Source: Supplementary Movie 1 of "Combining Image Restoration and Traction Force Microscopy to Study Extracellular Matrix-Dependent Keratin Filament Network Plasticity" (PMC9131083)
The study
The authors grow human keratinocytes on micropatterns coated with defined extracellular matrix proteins and use live fluorescence imaging, image restoration, filament segmentation and traction force microscopy to examine the keratin filament network.

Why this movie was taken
It is part of the keratin flow measurements in single living cells. Both panels show a HaCaT clone B10 cell making EYFP-tagged human keratin 5 (HK5-EYFP, shown in grey), so the fluorescence reports keratin. The cells sit on D-shaped micropatterns, meant to mimic the shape of migrating keratinocytes, coated with fibronectin (left) or laminin-332 (right). Superimposed blue vectors give the local keratin flow rate, computed from the images with a cross-correlation program (CMove). Confocal time-lapse, one image per minute for about 30 min; the printed clock runs from 00:00:00 to 00:28:00, read here as h:min:s. Scale bar 10 µm.

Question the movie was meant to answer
How does keratin move within each cell, where, and does this depend on the matrix coating?

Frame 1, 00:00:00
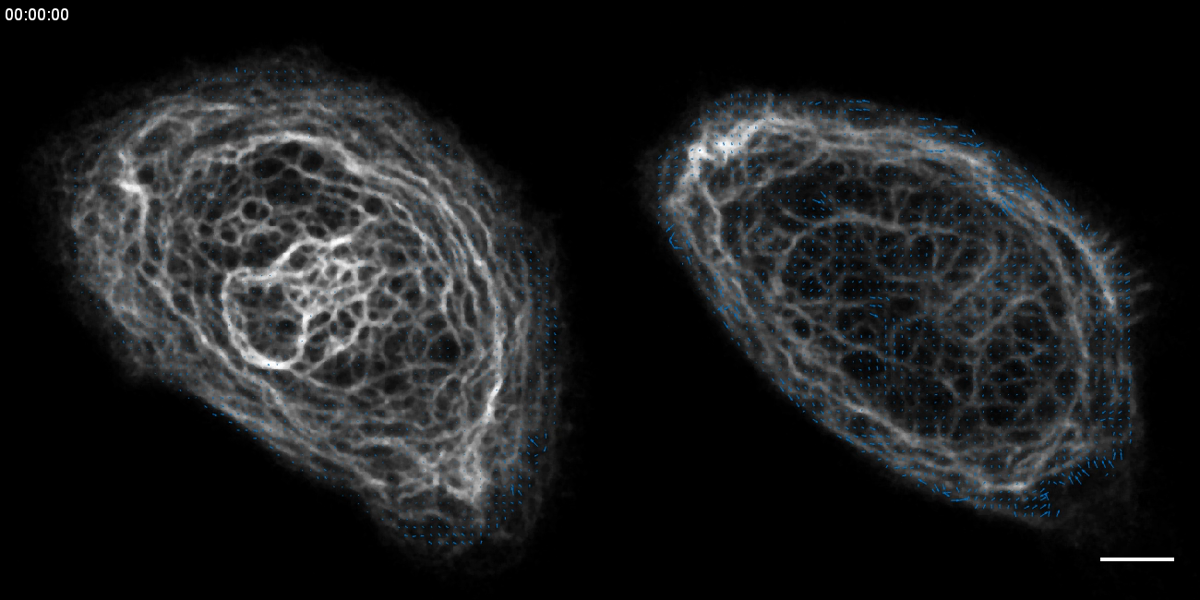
Keratin 5 in these HaCaT keratinocytes pairs with a type I keratin, usually K14, to build apolar filaments that bundle into a cell-wide, load-bearing network. Other work describes a keratin cycle: filaments form near the cell edge, move inward with help from actin flow and microtubules, and bundle, and then either join a stable perinuclear cage or disassemble into reusable subunits. The coatings should tap this system differently. Fibronectin mainly engages integrins of actin-linked focal adhesions, whereas laminin-332 also binds α6β4, which hemidesmosomes couple to keratin through plectin and BP230. The test is whether that anchorage alters keratin movement.

Both cells already hold a continuous, mature network. On fibronectin, HK5-EYFP marks concentric bundles, a tight mesh with a thick central loop, probably around the nucleus, and a faint, fine peripheral network where young filaments would be expected. On laminin-332, keratin is concentrated in a rim of bundles enclosing a more open mesh, with short filaments projecting from the curved edge. The longer flow vectors lie mostly at the periphery, more conspicuously on laminin-332, and many there run along the edge; interior ones are mostly tiny, and those over keratin-poor gaps may be correlation noise. One time point cannot establish sustained inward flow or a matrix effect.

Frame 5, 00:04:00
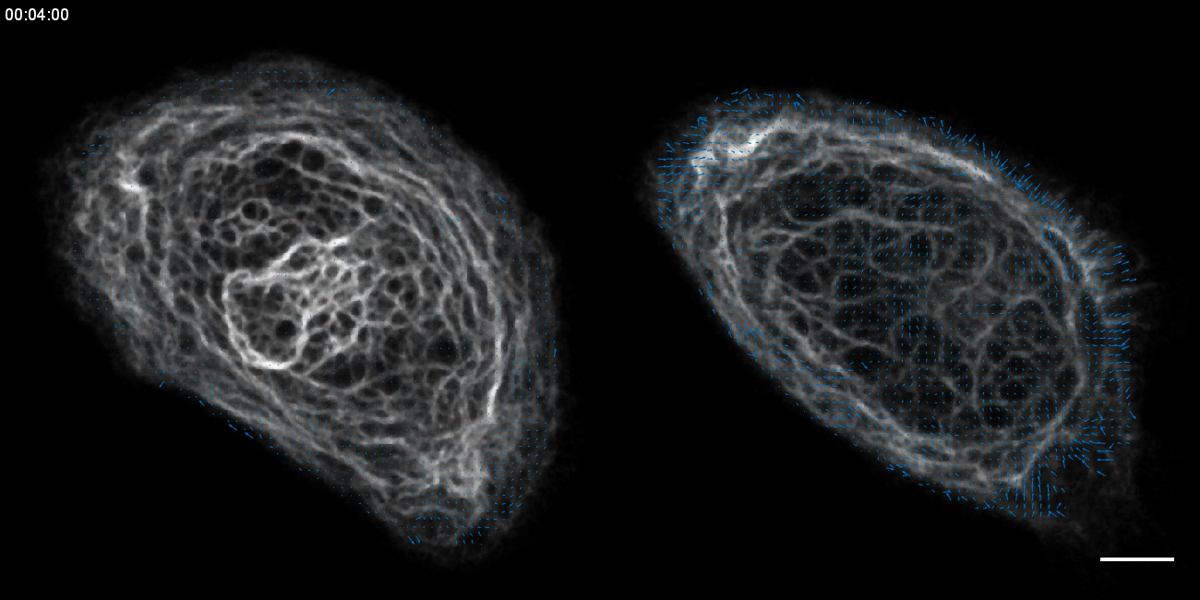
In the laminin-332 cell, the keratin rim is drawn inward at both ends and along the curved edge, while most of the fibronectin cell's network barely moves. On laminin, the bright bundle knot at one end shifts toward the cell center, bundles at the opposite corner pull in and straighten, and a bright bundle at the curved edge approaches the ring inside it. The retreat leaves a zone of faint HK5-EYFP outside, so keratin probably moves within the cell rather than with its edge, though no membrane marker confirms this. Rim displacement is mostly 0.5-1 µm in four minutes, up to about 1.5 µm. Peripheral vectors, earlier largely along the edge, now more often cross it, and the peripheral pattern shifts inward in each of the four minutes.

Actomyosin contraction or retrograde actin flow could be pulling the linked bundles; filament assembly alone would not explain whole bundles shifting together. Interior strands bend and rearrange without net flow.

On fibronectin, the central loop and inner bundles persist nearly unchanged. Only the outermost keratin creeps inward, by about 1 µm at the two ends. With one cell per coating, this contrast could reflect individual cell behavior.

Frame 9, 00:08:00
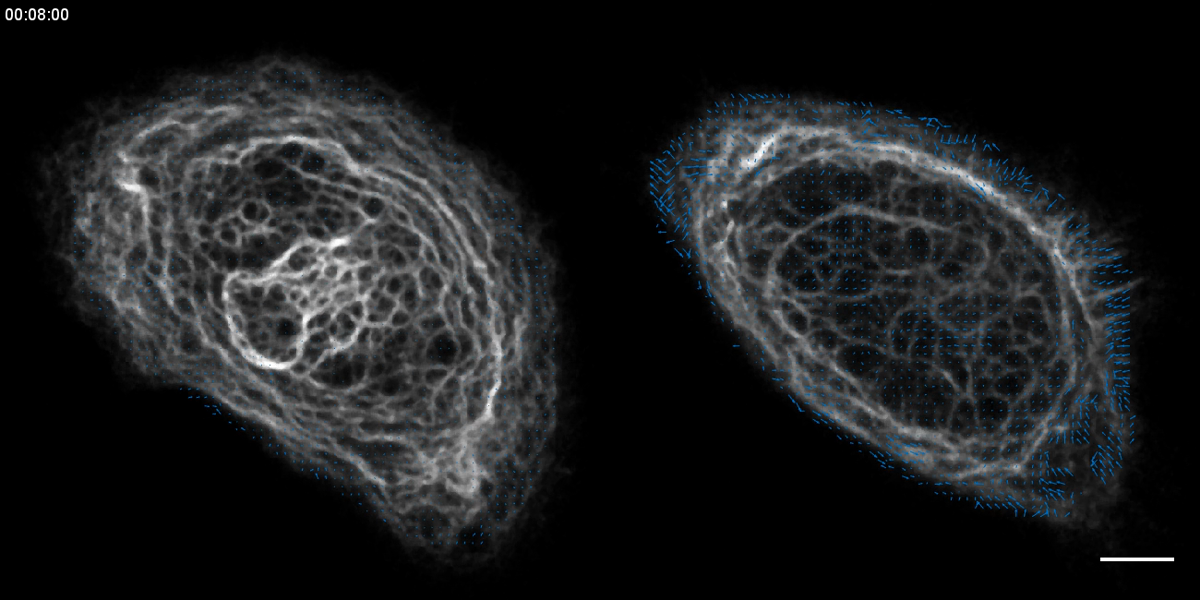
In the laminin-332 cell, the keratin rim keeps moving inward while its bundles converge. Along the curved edge, the bright outer bundle closes on the ring inside it, and over much of its length the two become one thicker band; this fits lateral bundling as filaments arrive from the periphery. At the end with the bright knot, the outer arm loses HK5-EYFP and leaves a compact, straighter bundle, while the neighboring rim shifts inward by about 1 µm and breaks up into short bright segments. The knot's apparent retreat thus partly reflects loss or spreading of its outer keratin, though a small focus change could also dim it. Nearby, branching interior strands become a smoother arch, probably by sliding and lateral bundling under tension.

The opposite corner continues to retract, its bundles by about 1 µm and the faint keratin outside them by nearly 2 µm. Long vectors there vary in direction from place to place, but their average is inward, so the outer network is being transported toward the rim as well as rearranged.

On fibronectin, the loop and mesh hold nearly the same geometry, with slow inward creep only near the edge, so its bundles remain mechanically stable over this interval.

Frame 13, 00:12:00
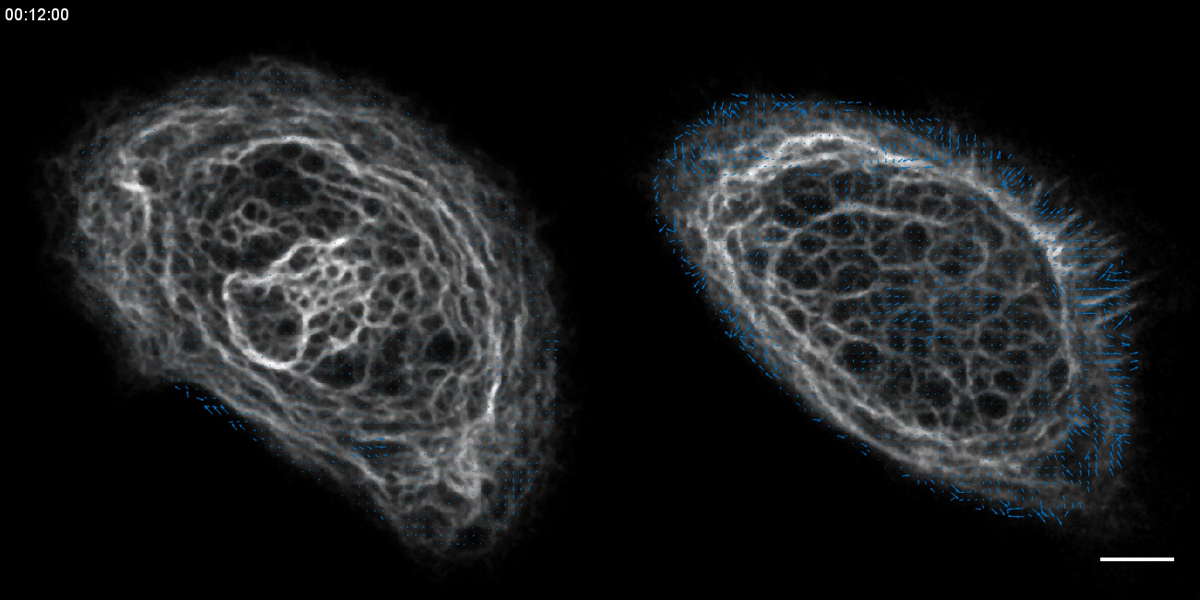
In the laminin-332 cell, keratin outside the rim keeps flowing inward while the rim itself slows and reorganizes. Along the curved edge and at the opposite corner, the outer network advances by 1-2 µm in four minutes, whereas the rim shifts only about 0.5 µm, so keratin piles up where the two meet. There the radial HK5-EYFP strands become denser and brighter. They could be new or growing filaments, or bundles stretched between the rim and peripheral anchors; no adhesion marker distinguishes them. The bright knot thins over the first three minutes and by minute 12 has merged into several interlaced strands, probably as bundles slid apart or splayed.

Inside, the main arch persists while many small, rounded meshes become distinct, mostly after minute 10. The rim and interior brighten together over those two minutes, which more likely reflects a network at another height entering the confocal plane than assembly of that many filaments; part of the strands' brightening may have the same cause. Peripheral vectors vary locally, but their net direction stays inward.

On fibronectin, the loop and concentric bundles keep their geometry, with local vectors near the slowly retreating straight edge, extending this network's stability to 12 minutes.

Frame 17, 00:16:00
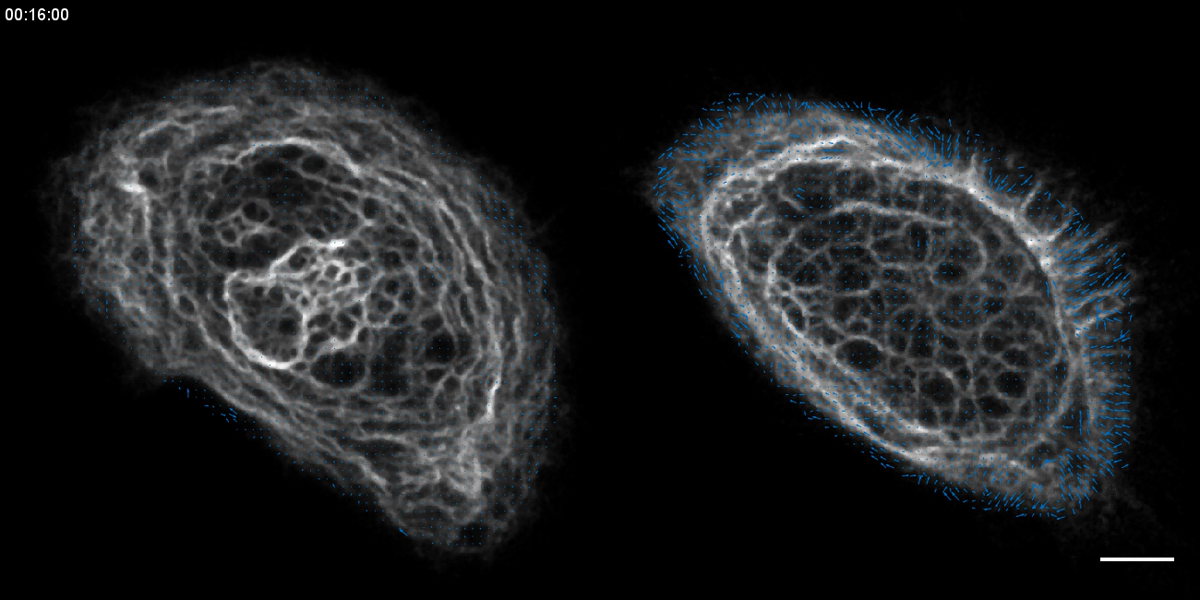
In the laminin-332 cell, keratin bundles tighten again into a continuous ring while peripheral keratin keeps moving toward it. At the end that held the bright knot, the interlaced HK5-EYFP strands become a smooth, bright arc by minute 16, so the earlier loosening was reversible, probably through renewed lateral bundling under tension. Along the curved edge, many fine radial strands give way to fewer, thicker ones with clear gaps between them and broad bases on the rim. That shape suggests filaments zipping together and carrying load between the rim and outer attachments, though neither adhesions nor force are shown. Keratin there advances about 1 µm, faster than at the straight side, so flow is inward but uneven around the cell.

Inside, the arch fades and returns near its end closest to the former knot while many meshes persist, supporting the focus explanation over new assembly or loss.

On fibronectin, the mesh beside the central loop opens: strands crossing several small meshes disappear, leaving large, rounded, keratin-poor gaps, although the loop and concentric bundles stay in place. Strands may have slid to the margins, been pushed aside by organelles, left the focal plane or disassembled.

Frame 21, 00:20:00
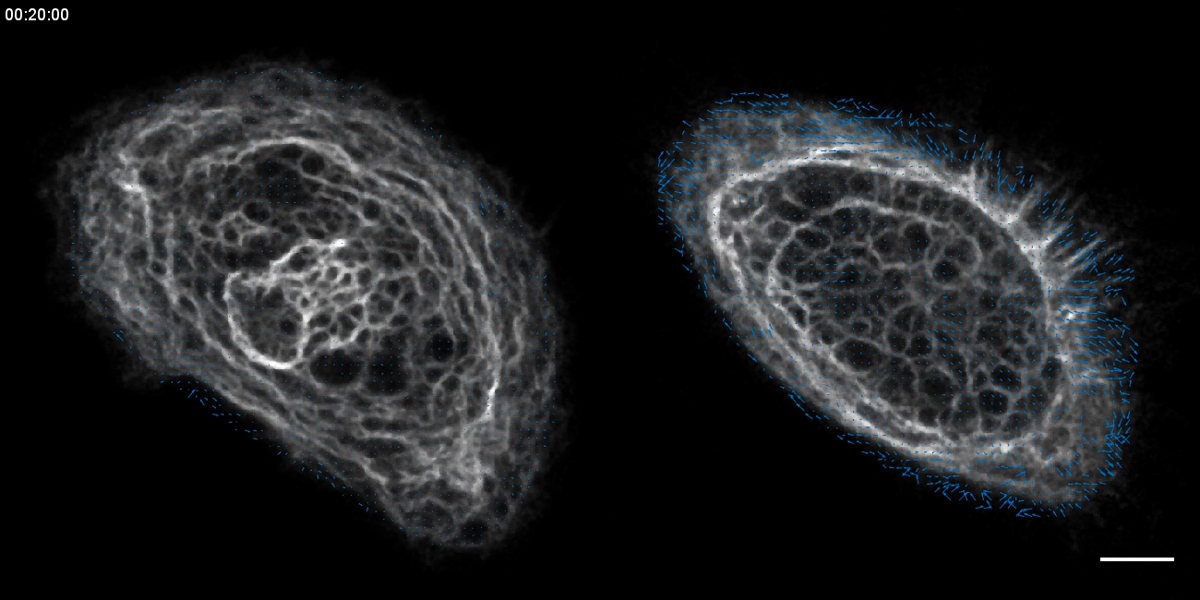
In the laminin-332 cell, the keratin ring draws inward again at both ends as the inward flow outside it speeds up, leaving a broader zone of fine HK5-EYFP mesh between ring and periphery. The ring's end where the bright knot once sat shifts inward by about 1 µm and sharpens. At the opposite corner, mesh fills the widening band outside the ring. Along the curved edge, outer keratin advances about 2 µm in four minutes, roughly twice its earlier rate, and feeds toward the rim. The network is thus separating into a compact bundled ring and a finer outer mesh, probably because contraction or actin flow gathers bundles while the outer filaments are replenished or stay partly attached; actin and adhesions are unlabelled.

The radial strands persist, and several ring attachments become tent-shaped, as expected if tethered bundles resist inward pull. Individual edge vectors still vary in direction, but their net motion is inward in every minute; a burst of interior vectors lasts only about a minute and gives no lasting displacement.

On fibronectin, the loop and concentric bundles hold, and the gaps beside the loop stay open, enlarging only slightly.

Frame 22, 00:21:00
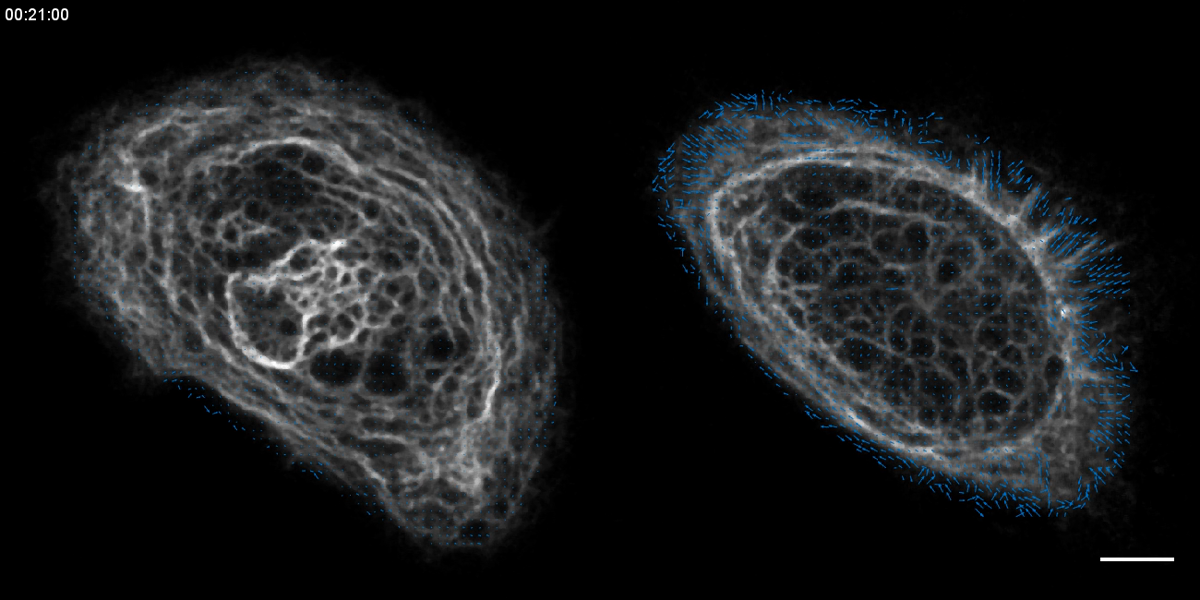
In the laminin-332 cell, the keratin ring holds its position over this minute while the finer network outside it continues inward by roughly 0.2-0.3 µm at both ends and along the curved edge. Along the straight side, where there is almost no inward movement, the ring resolves into more distinct parallel bundles, probably because a slightly different height is in focus. On the curved edge, the tent-shaped attachments persist but the radial HK5-EYFP strands beyond them look fainter and less distinct. Neighboring vectors there, and at the end that held the knot, form aligned patches crossing the edge, whereas those along the straight edge run mostly parallel to it, so inward flow is regional rather than uniform.

Inside, the arch remains but weakens toward one end, and many mesh walls dim or change outline together while their vectors stay tiny. The outer zone, ring and interior all lose roughly a sixth of their signal or more in this one minute, which a focus shift explains better than filament disassembly; the fainter radial strands probably share that cause.

On fibronectin, the central loop and concentric bundles are essentially unchanged, with only short vectors, mainly at the straight edge.

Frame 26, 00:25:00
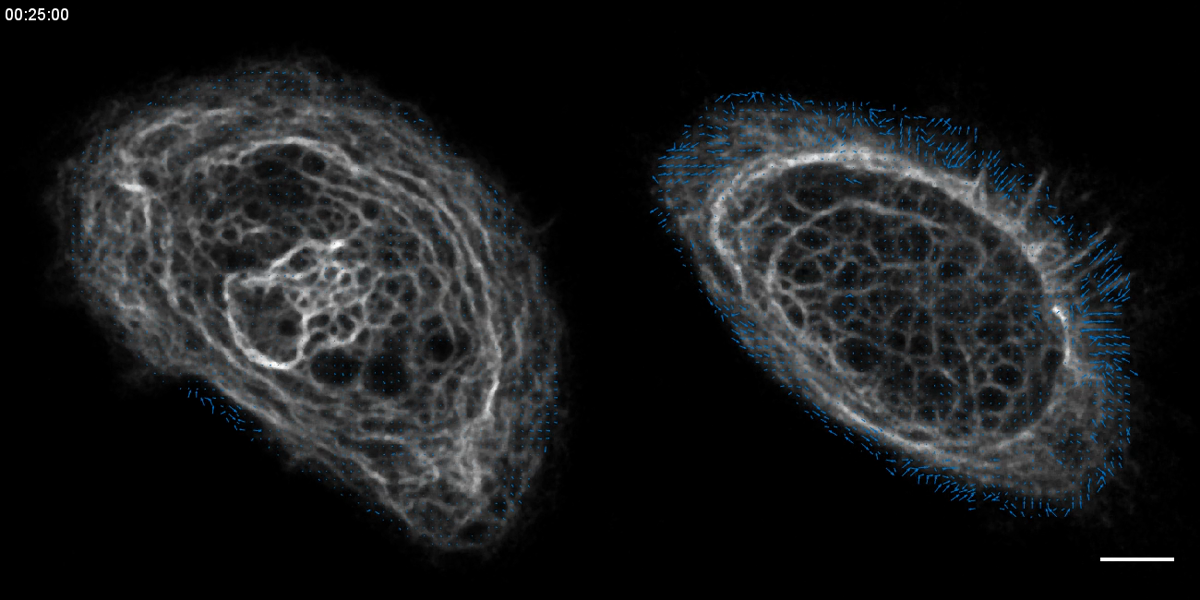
In the laminin-332 cell, keratin bundles along the curved side of the ring gather into one thick band, extending the earlier cycle of loosening and rebundling. The separate strands there merge mainly after minute 23, while the straight side keeps several parallel bundles, so bundling is regional. It is strongest where keratin arrives: outer filaments along the curved edge and at the opposite corner advance about 1.5 µm, against a few tenths of a micrometre at the straight side and the former knot end. A bright HK5-EYFP spot on the curved side lengthens into a short bundle along the ring, probably as neighboring filaments align and zip together, although a tilted bundle entering focus could look similar.

The radial strands sharpen into tapered spikes on broad bases, and one attachment opens into a small loop. This supports tethered bundles under inward load, without showing what anchors them. Vectors beyond the ring cross the edge in aligned patches that shift between minutes, so inward flow is sustained overall but patchy. Inside, the whole network dims further to minute 22, then the arch becomes more continuous and small meshes sharpen again without sustained displacement, consistent with changing focus.

On fibronectin, the loop and concentric bundles persist, with only subtle changes in the fine mesh near the loop.

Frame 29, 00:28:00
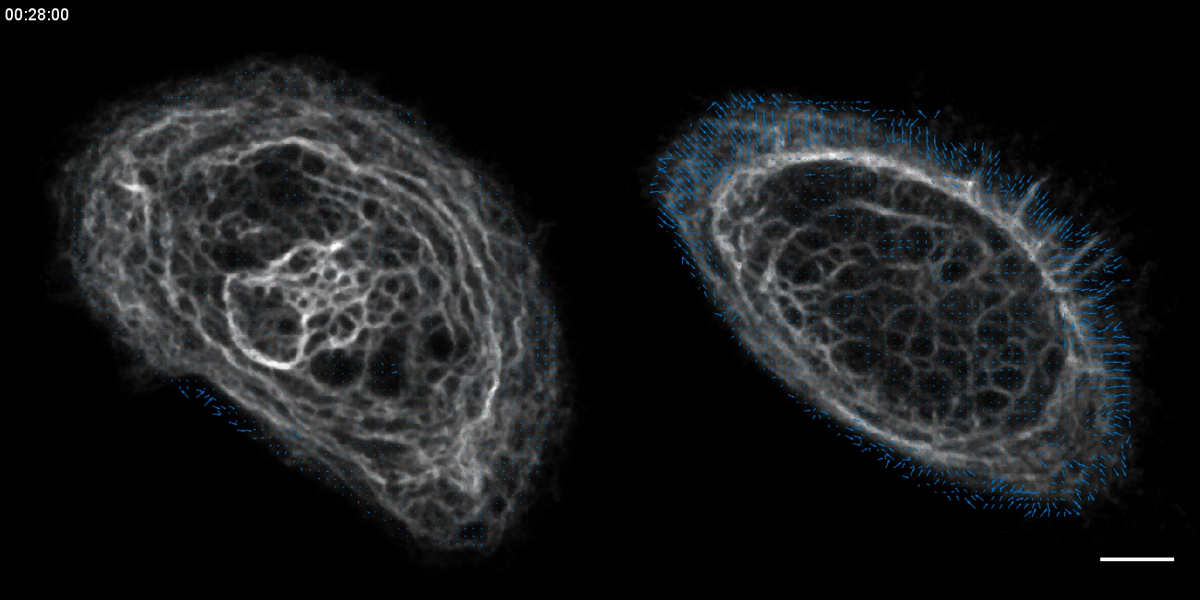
In the laminin-332 cell, the keratin ring becomes smoother while outer keratin still flows toward it from the curved edge. Filaments there advance a further 1.3 µm in three minutes, but inward movement nearly stops at the straight side and outside the ring's former knot end. The short bright bundle dims and the small looped attachment is absorbed into an even band. The spike nearest the former knot end shrinks into the ring, probably as its filaments slacken, detach or are drawn in, while the taller spike beside it keeps its length.

Inside, the arch is continuous to minute 26, thins at minute 27 and shows a gap at minute 28. It had broken and rejoined at the same place several times before, and the surrounding meshes dim with it, so strands leaving the focal plane are more likely than breakage; local disassembly is not excluded.

In the last frame, vectors align across the edge over a broad zone, resembling earlier patches at 17-21 min.

On fibronectin, the loop and concentric bundles remain in place. Across 28 minutes, peripheral keratin moved inward in both cells, about four times faster in the laminin-332 cell; one cell per coating cannot establish the matrix as the cause.

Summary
HK5-EYFP reports keratin filaments, which bundle into a load-bearing network and can move with the actin they are linked to or by sliding, bundling and turnover. The fibronectin cell keeps its central loop and concentric bundles for all 28 minutes. Its outermost keratin creeps inward by only 1-2 µm, fastest at the ends in the first minutes, and large gaps open in the mesh beside the loop, mainly at 10-17 min.

The laminin-332 cell remodels throughout. Its peripheral keratin moves inward in every minute and converges on a bundled ring. The rim retreats at both ends and along the curved edge from the start, the bright knot at one end disperses by 12 min, and by 16 min bundles there regroup into a smooth arc. Flow is fastest at 16-20 min, when a finer outer mesh separates from the ring. Over the movie, the ring shifts inward by roughly 4-6 µm at the former knot end and along the curved edge, but only about 1 µm at the straight side, while keratin remains outside it. Radial strands on the curved edge thicken and form tapered attachments by 16-25 min; some are drawn into the ring by 28 min. Actin flow or contraction acting on tethered bundles probably drives this, but actin and adhesions are unlabelled. The interior has no net flow, and its brightening and dimming mostly reflect focus.

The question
The movie answers how and where keratin moves. In both cells net movement is inward, fastest at the periphery and close to zero in the center. In the laminin-332 cell, keratin in the outer few micrometres moves inward at about 0.25 µm/min on average, sustained over the whole movie although single vectors vary; flow is strongest along the curved edge and at one corner, and weakest along the straight side. The fibronectin cell shows the same inward direction at about 0.06 µm/min. Primary keratinocytes also show inward flow that peaks at the periphery, closely follows actin flow and reaches 0.9 µm/min when they migrate [PMC7067805]. Whether movement depends on the coating remains open: keratin moved inward about four times faster in this laminin-332 cell, but one cell per coating, with different starting networks, cannot show that the matrix caused this.

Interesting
First, faster flow on laminin-332 is the opposite of what simple anchorage predicts. In A431 cells, keratin moves more when hemidesmosome-like structures are lost [PMC4805305]. Perhaps hemidesmosomes are few or lie under the ring, or actin flow is faster on this coating. My confidence is low. Measuring many cells per coating, with β4 integrin and actin imaged beside keratin, would decide.

Second, keratin in the laminin-332 cell separates into a compact ring and a finer outer mesh that persists although it moves inward, so it is probably replenished from the edge. The separation is clear, the replenishment inferred. Photobleaching the outer mesh and inhibiting myosin II would distinguish turnover from pulling.

Third, radial strands on the curved edge join the ring through tapered bases (16-28 min), as if tethered under load. I am moderately confident of tension, but not of the anchor. Labelling plectin and paxillin, and cutting single strands by laser to measure recoil, would test this. Plectin loss should weaken the strands if hemidesmosome-type links hold them.

Fourth, large rounded gaps open beside the loop on fibronectin, although the bundles barely move. Organelles or the nucleus may push the mesh apart, or strands may leave focus. My confidence in the cause is low; z-stacks with nuclear and organelle markers would decide.

